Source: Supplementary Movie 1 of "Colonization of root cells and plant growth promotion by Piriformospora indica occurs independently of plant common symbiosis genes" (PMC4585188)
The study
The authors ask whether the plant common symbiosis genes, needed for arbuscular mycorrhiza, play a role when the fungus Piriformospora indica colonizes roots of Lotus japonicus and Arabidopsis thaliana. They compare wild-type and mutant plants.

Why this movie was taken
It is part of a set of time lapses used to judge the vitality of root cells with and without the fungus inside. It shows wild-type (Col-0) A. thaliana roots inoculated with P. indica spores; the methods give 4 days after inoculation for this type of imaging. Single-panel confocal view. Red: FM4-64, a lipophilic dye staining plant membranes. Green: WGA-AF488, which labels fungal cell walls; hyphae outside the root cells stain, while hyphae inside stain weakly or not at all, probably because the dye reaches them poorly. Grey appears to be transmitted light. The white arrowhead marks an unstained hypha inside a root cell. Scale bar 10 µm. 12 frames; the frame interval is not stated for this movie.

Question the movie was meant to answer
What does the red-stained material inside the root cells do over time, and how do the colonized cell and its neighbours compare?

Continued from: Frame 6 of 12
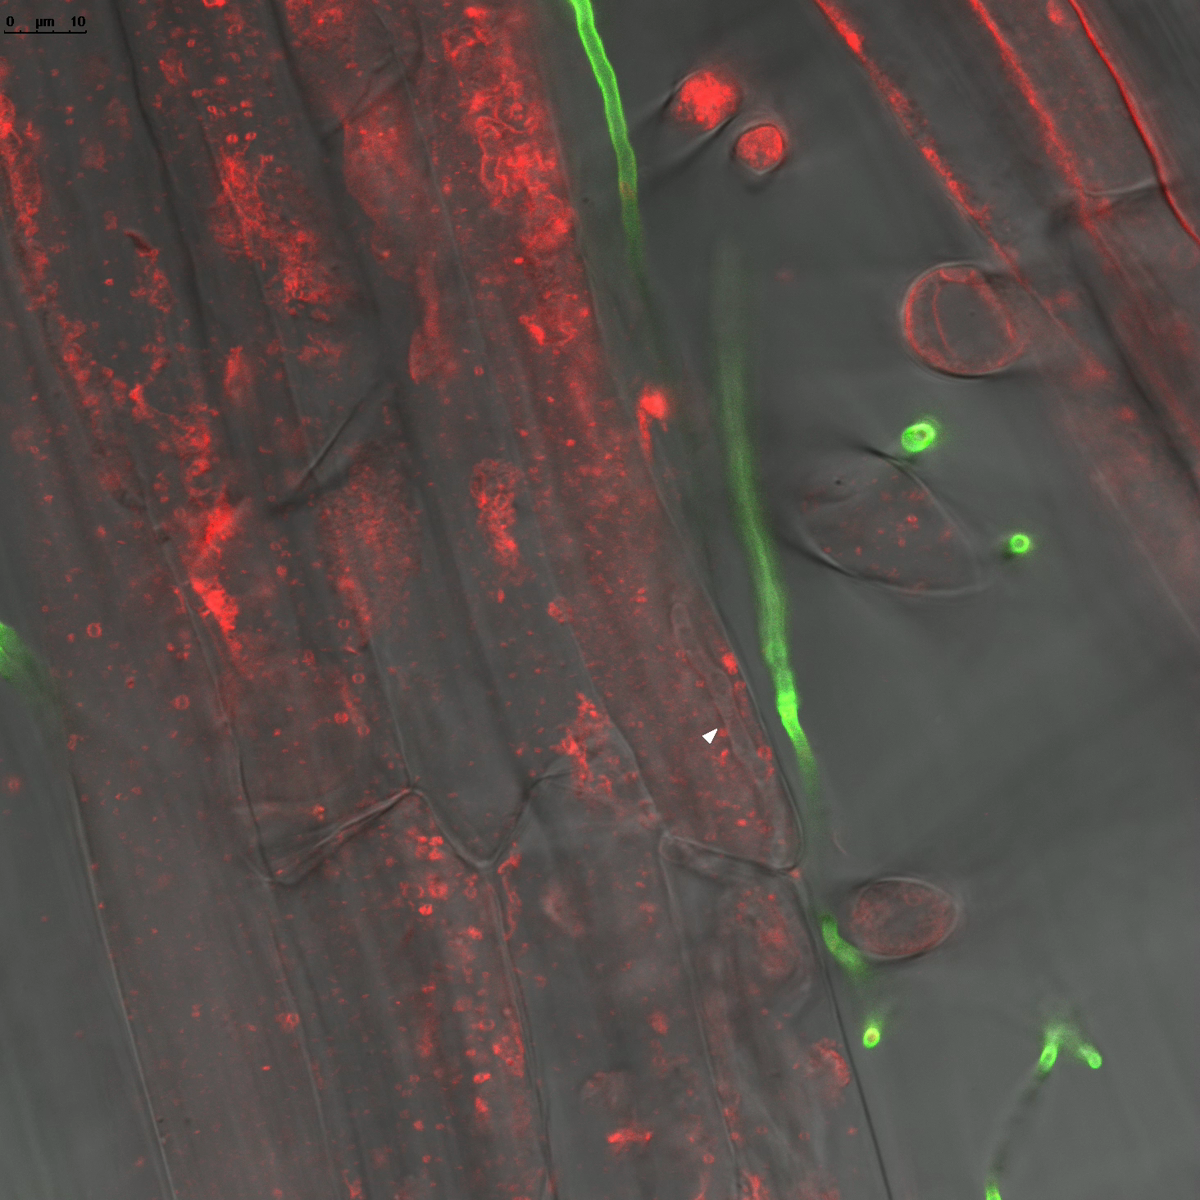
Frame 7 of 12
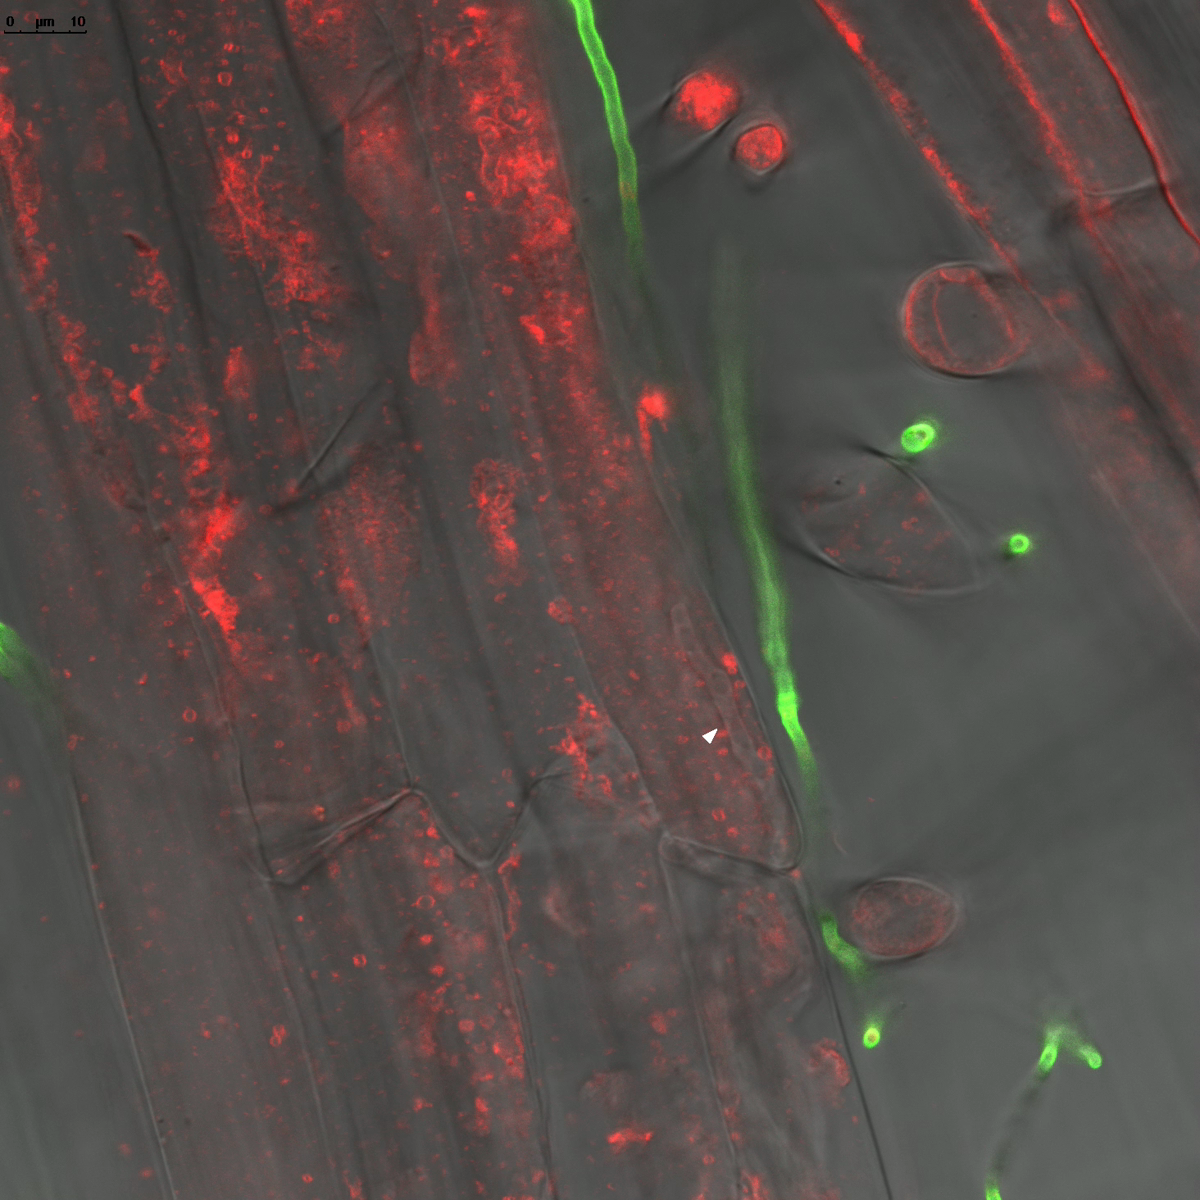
Mobile compartments in the root cells keep passing through the imaged layer while the anchored membranes hold. Above the slanted end wall, most of the rings are gone or blurred, but the lengthwise strand stays and the bright body beside it has shifted only about 1 µm. Below the wall, the clustered rings have dispersed, leaving one open ring about 2 µm wide, probably a small vacuole or swollen endosome, and a separate bright body has entered sparsely stained cytoplasm nearby. Two relatively isolated bodies, in different uncolonized regions, may have been followed: each lies about 2 µm further along the root if its identity is right. That would fit transport along lengthwise actin cables, but one step each is no proof. The fold along the side wall and the dense patches stay put.

In the colonized cell, a small ring now sits near the tapered end where only puncta were evident, and neighbouring puncta have moved, while the brightest body beside the hypha remains fixed. The cell containing the fungus therefore still rearranges its membranes, with no sign so far of arrest or collapse.

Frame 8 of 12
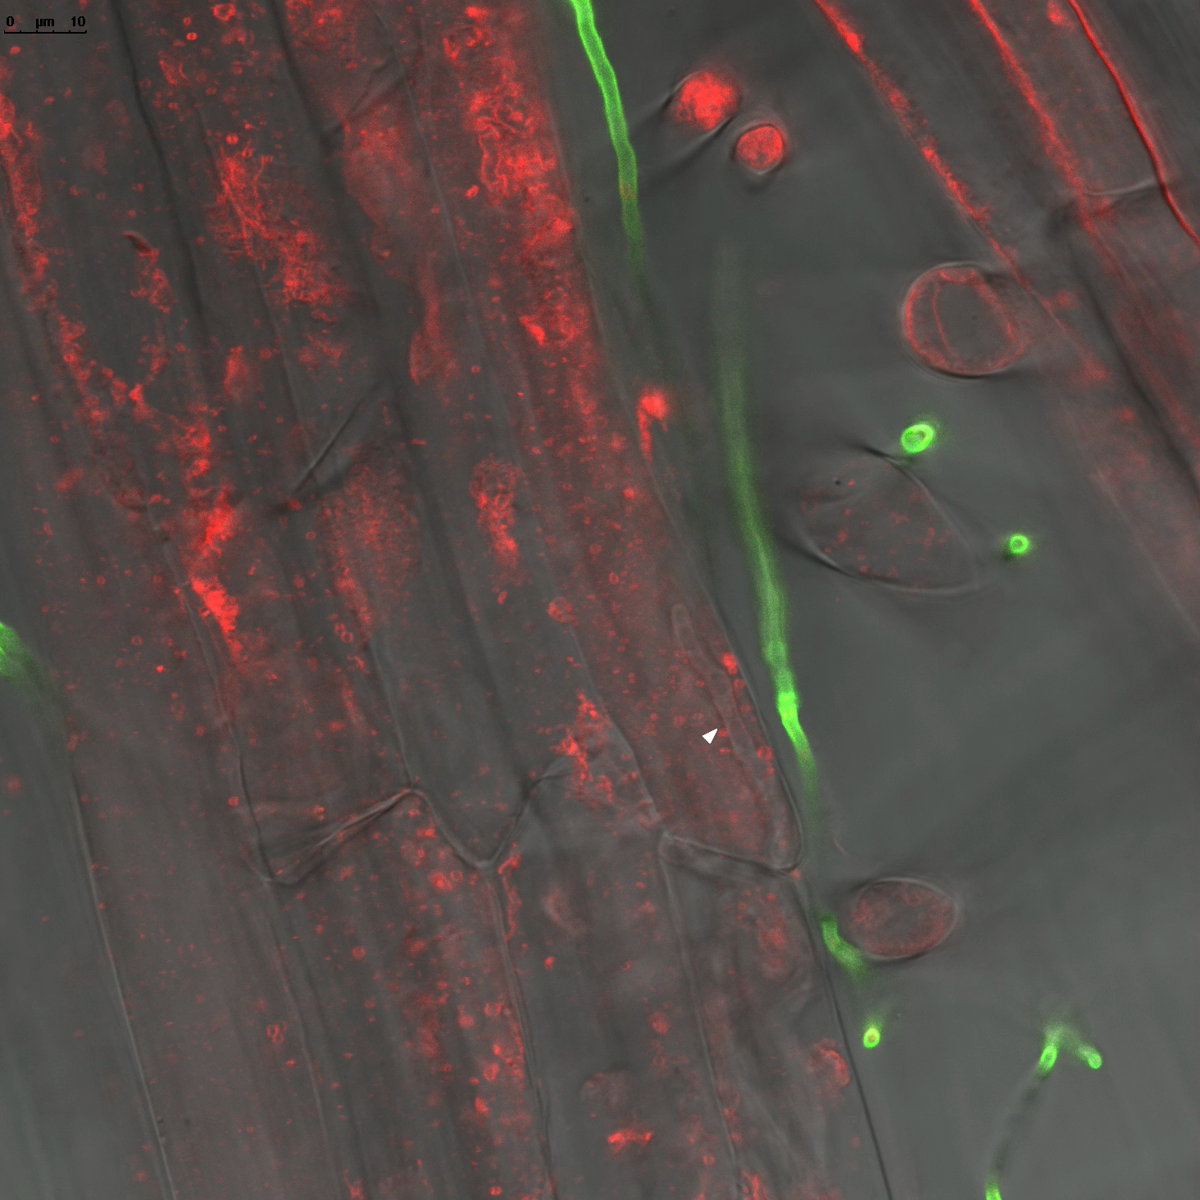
The root cells are still shuffling small compartments through the cytoplasm, and nothing suggests the traffic is slowing. Below the slanted end wall, the open ring is gone from its place and bright bodies now crowd closer to the wall. The body that had entered the sparsely stained cytoplasm is still there, about 1 µm from its last position, so some compartments linger. Above the wall, two touching rings, each a little over 1 µm wide, lie near where a single ring was. Division, docking or the arrival of a second vesicle are all possible, and one frame cannot separate them. Dense patches and the side-wall fold hold, so a large focus shift is an unlikely cause.

In the colonized cell, the small ring near the tapered end has left and a bright punctum appears farther up. A ring nearly 2 µm wide between the hypha and the outer wall has not moved, nor has the brightest body, so compartments against the hypha are held while others come and go. In a neighbouring cell, the isolated ring that had seemed to advance along the root now lies about 1.5 µm back, if it is the same one. That weakens the case for steady lengthwise transport.

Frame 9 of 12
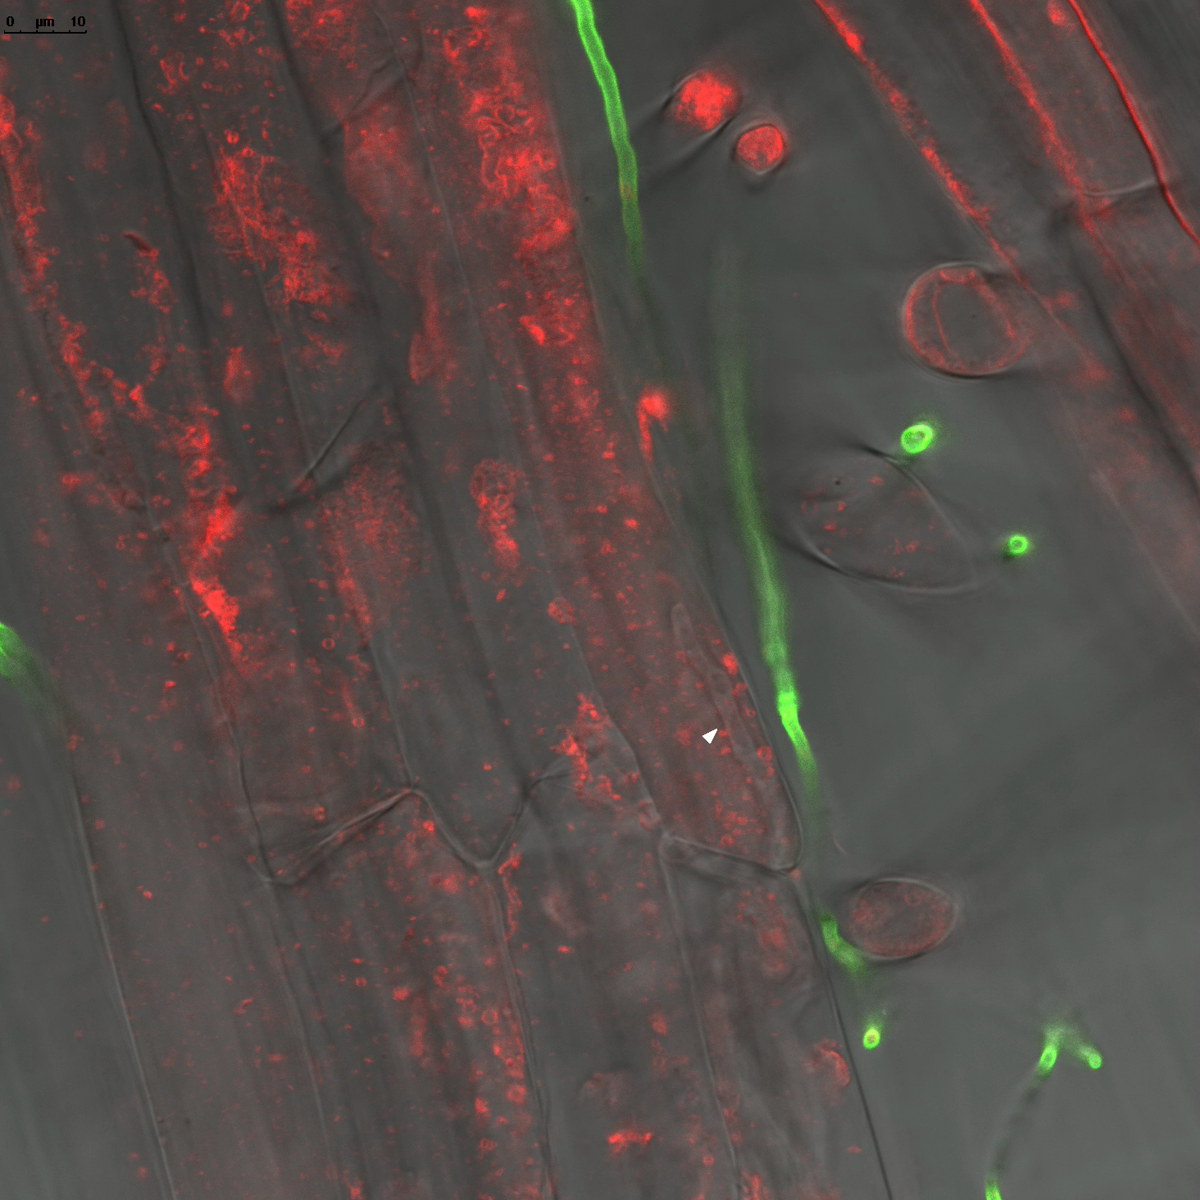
Single-ring compartments have replaced the touching pair above the slanted end wall. One ring, about 1.5 µm wide, lies near the pair's old position and another sits at the end of a short lengthwise strand. If the pair were halves of a division, this could be their separation, but brief contact followed by departure is at least as likely. Below the wall, the crowded bodies have thinned, leaving one bright body and a blurred patch.

In the next uncolonized cell, an isolated body may have moved about 2 µm obliquely across the cell rather than along it. If it is the same body, not all movement follows the root axis. The side-wall fold and dense patches hold.

In the colonized cell, several distinct bodies now lie between the hypha and the tapered end, and the punctum seen farther up may have moved 3–4 µm toward that end. The brightest body beside the hypha stays anchored. Membrane remodelling therefore continues around the fungus, still consistent with living cytoplasm.

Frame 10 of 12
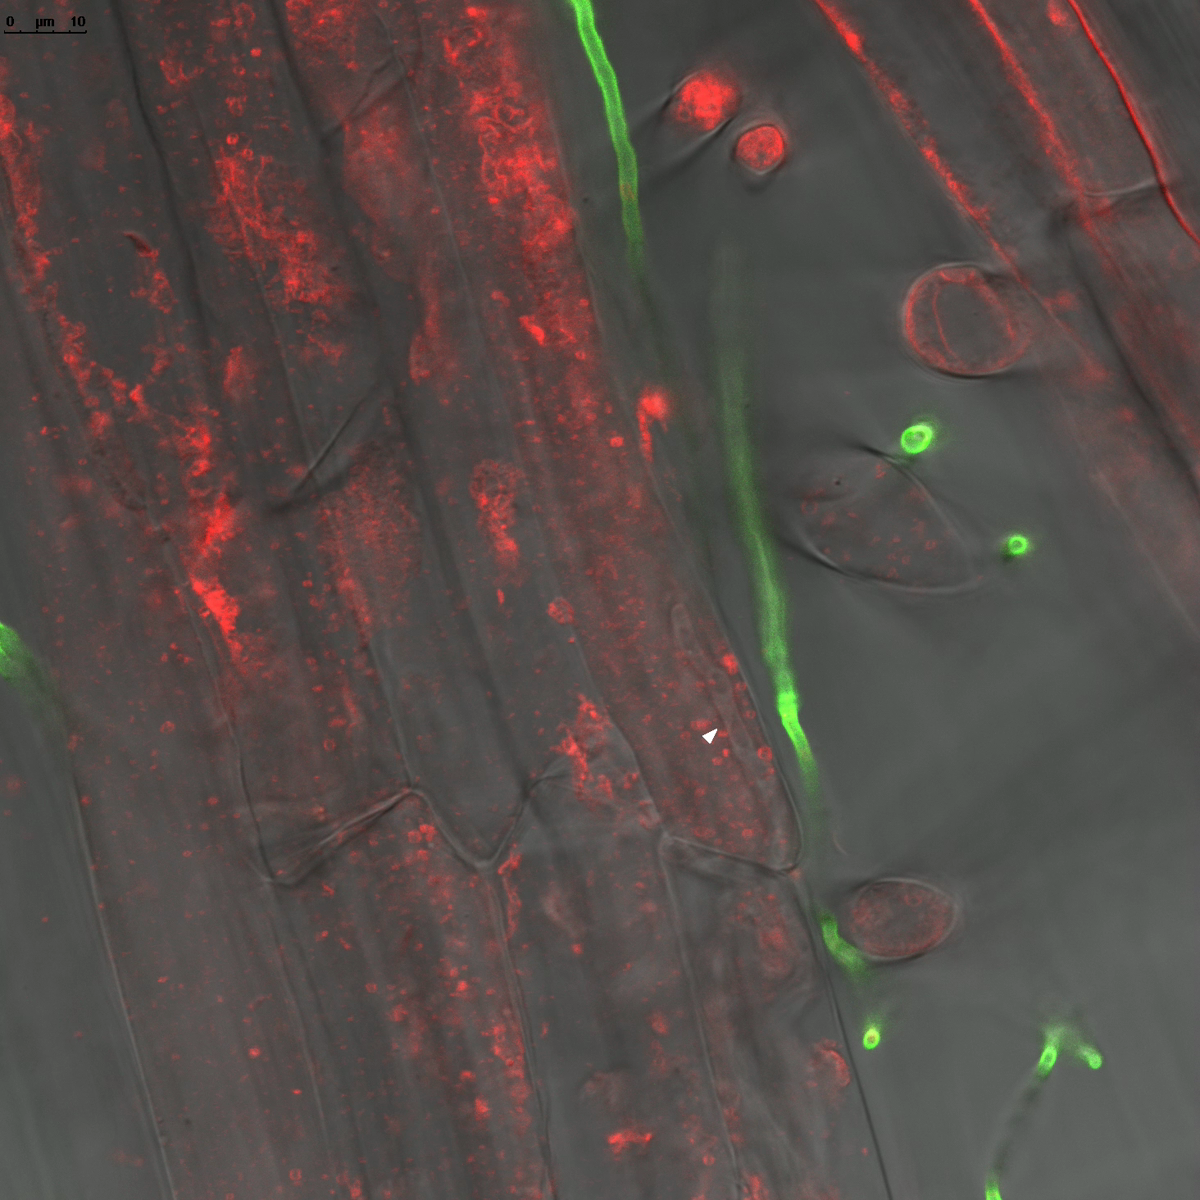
The root cells continue to swap small compartments, and the place just below the slanted end wall is being refilled. Where one bright body lay, two or three touching FM4-64-outlined rings, each roughly 1–1.5 µm wide, now crowd against the wall. They are probably vesicles or small vacuoles collecting where cytoplasm is thick, though the earlier body may have been an unresolved cluster.

Above the wall, a ring near the touching pair's old site has gone, and another lies about 4 µm from the strand's end, obliquely across the cell if it is the one seen there. The strand itself persists. In the next cell, the isolated body that seemed to move obliquely has vanished, so that path cannot be confirmed.

In the colonized cell, the larger bodies between hypha and tapered end have given way to smaller rings and puncta, while the body beside the hypha holds. This rearrangement resembles that in the neighbours and still favours living cytoplasm, without proving motor-driven transport.

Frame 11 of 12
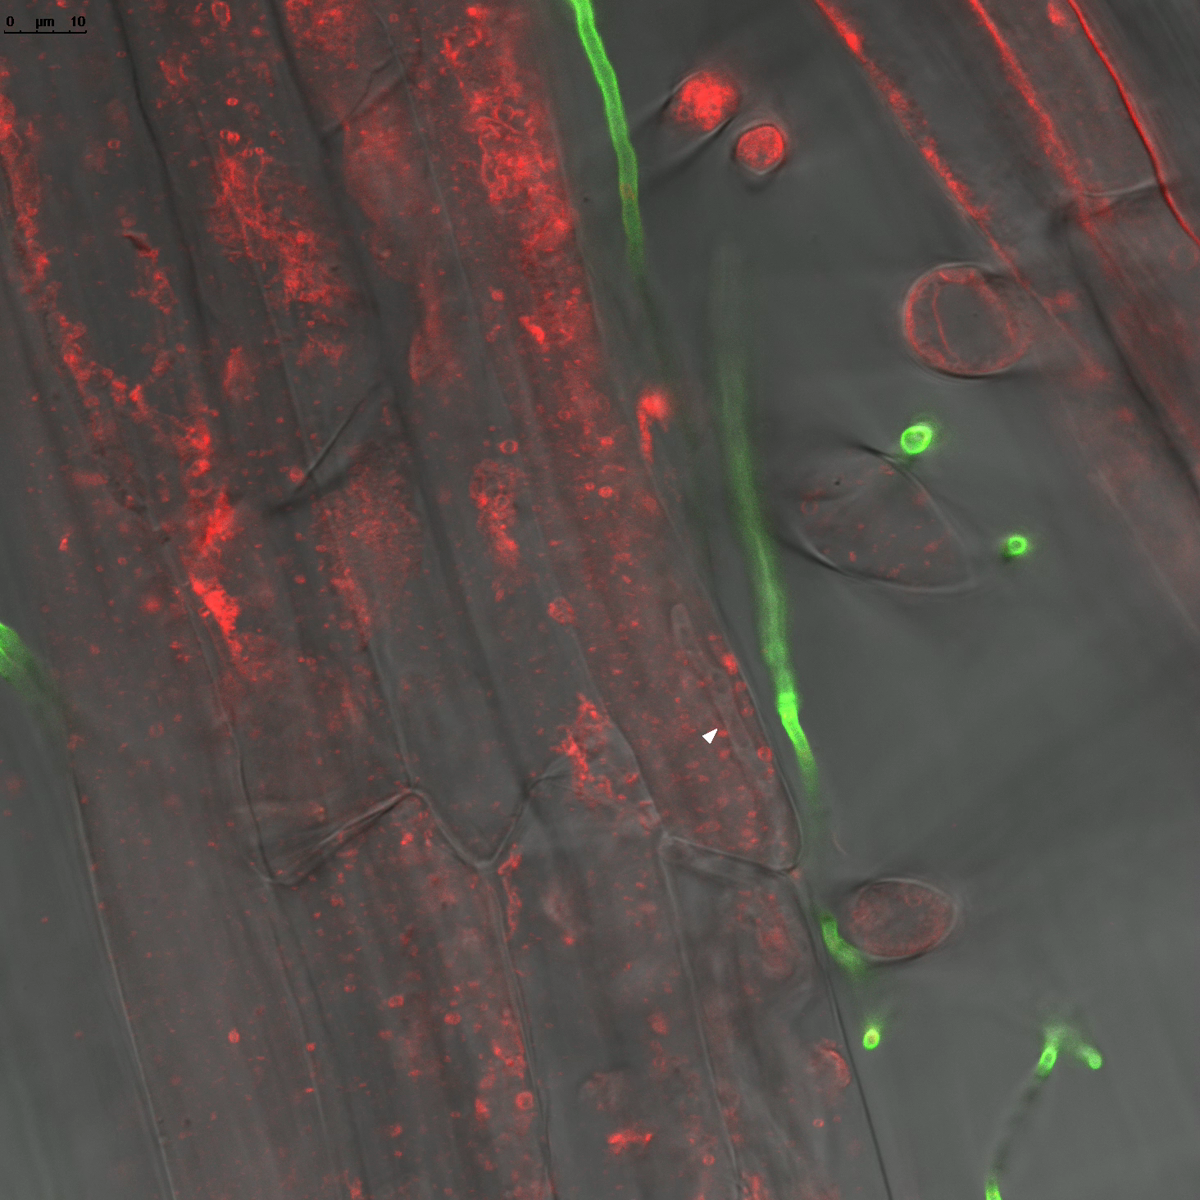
The root cells are still exchanging small compartments, and the crowd just below the slanted end wall proved as brief as earlier ones. Its touching FM4-64-outlined rings have given way to one or two smaller bodies, while a distinct ring about 2 µm wide, probably a small vacuole or swollen endosome, appears deeper in that cell. Arrival from elsewhere or from another depth explains this better than new formation. Above the wall, the lengthwise strand is fainter and more blurred but still in place. Bleaching of the dye explains part of this, since dense patches are dimming too, and a slight focus change could explain the rest. In a sparsely stained neighbour, an isolated body may have moved about 3 µm obliquely, if it is the same one.

In the colonized cell, rings and puncta near the tapered end are redistributed again. The bodies lining the hypha on both flanks, including the brightest one and a ring nearly 2 µm wide nearer the tapered end, have held their places since the start, perhaps tethered, or wedged between hypha and wall on the outer side. Mobile and held membranes thus still coexist around the fungus, favouring living cytoplasm without identifying the driving force.

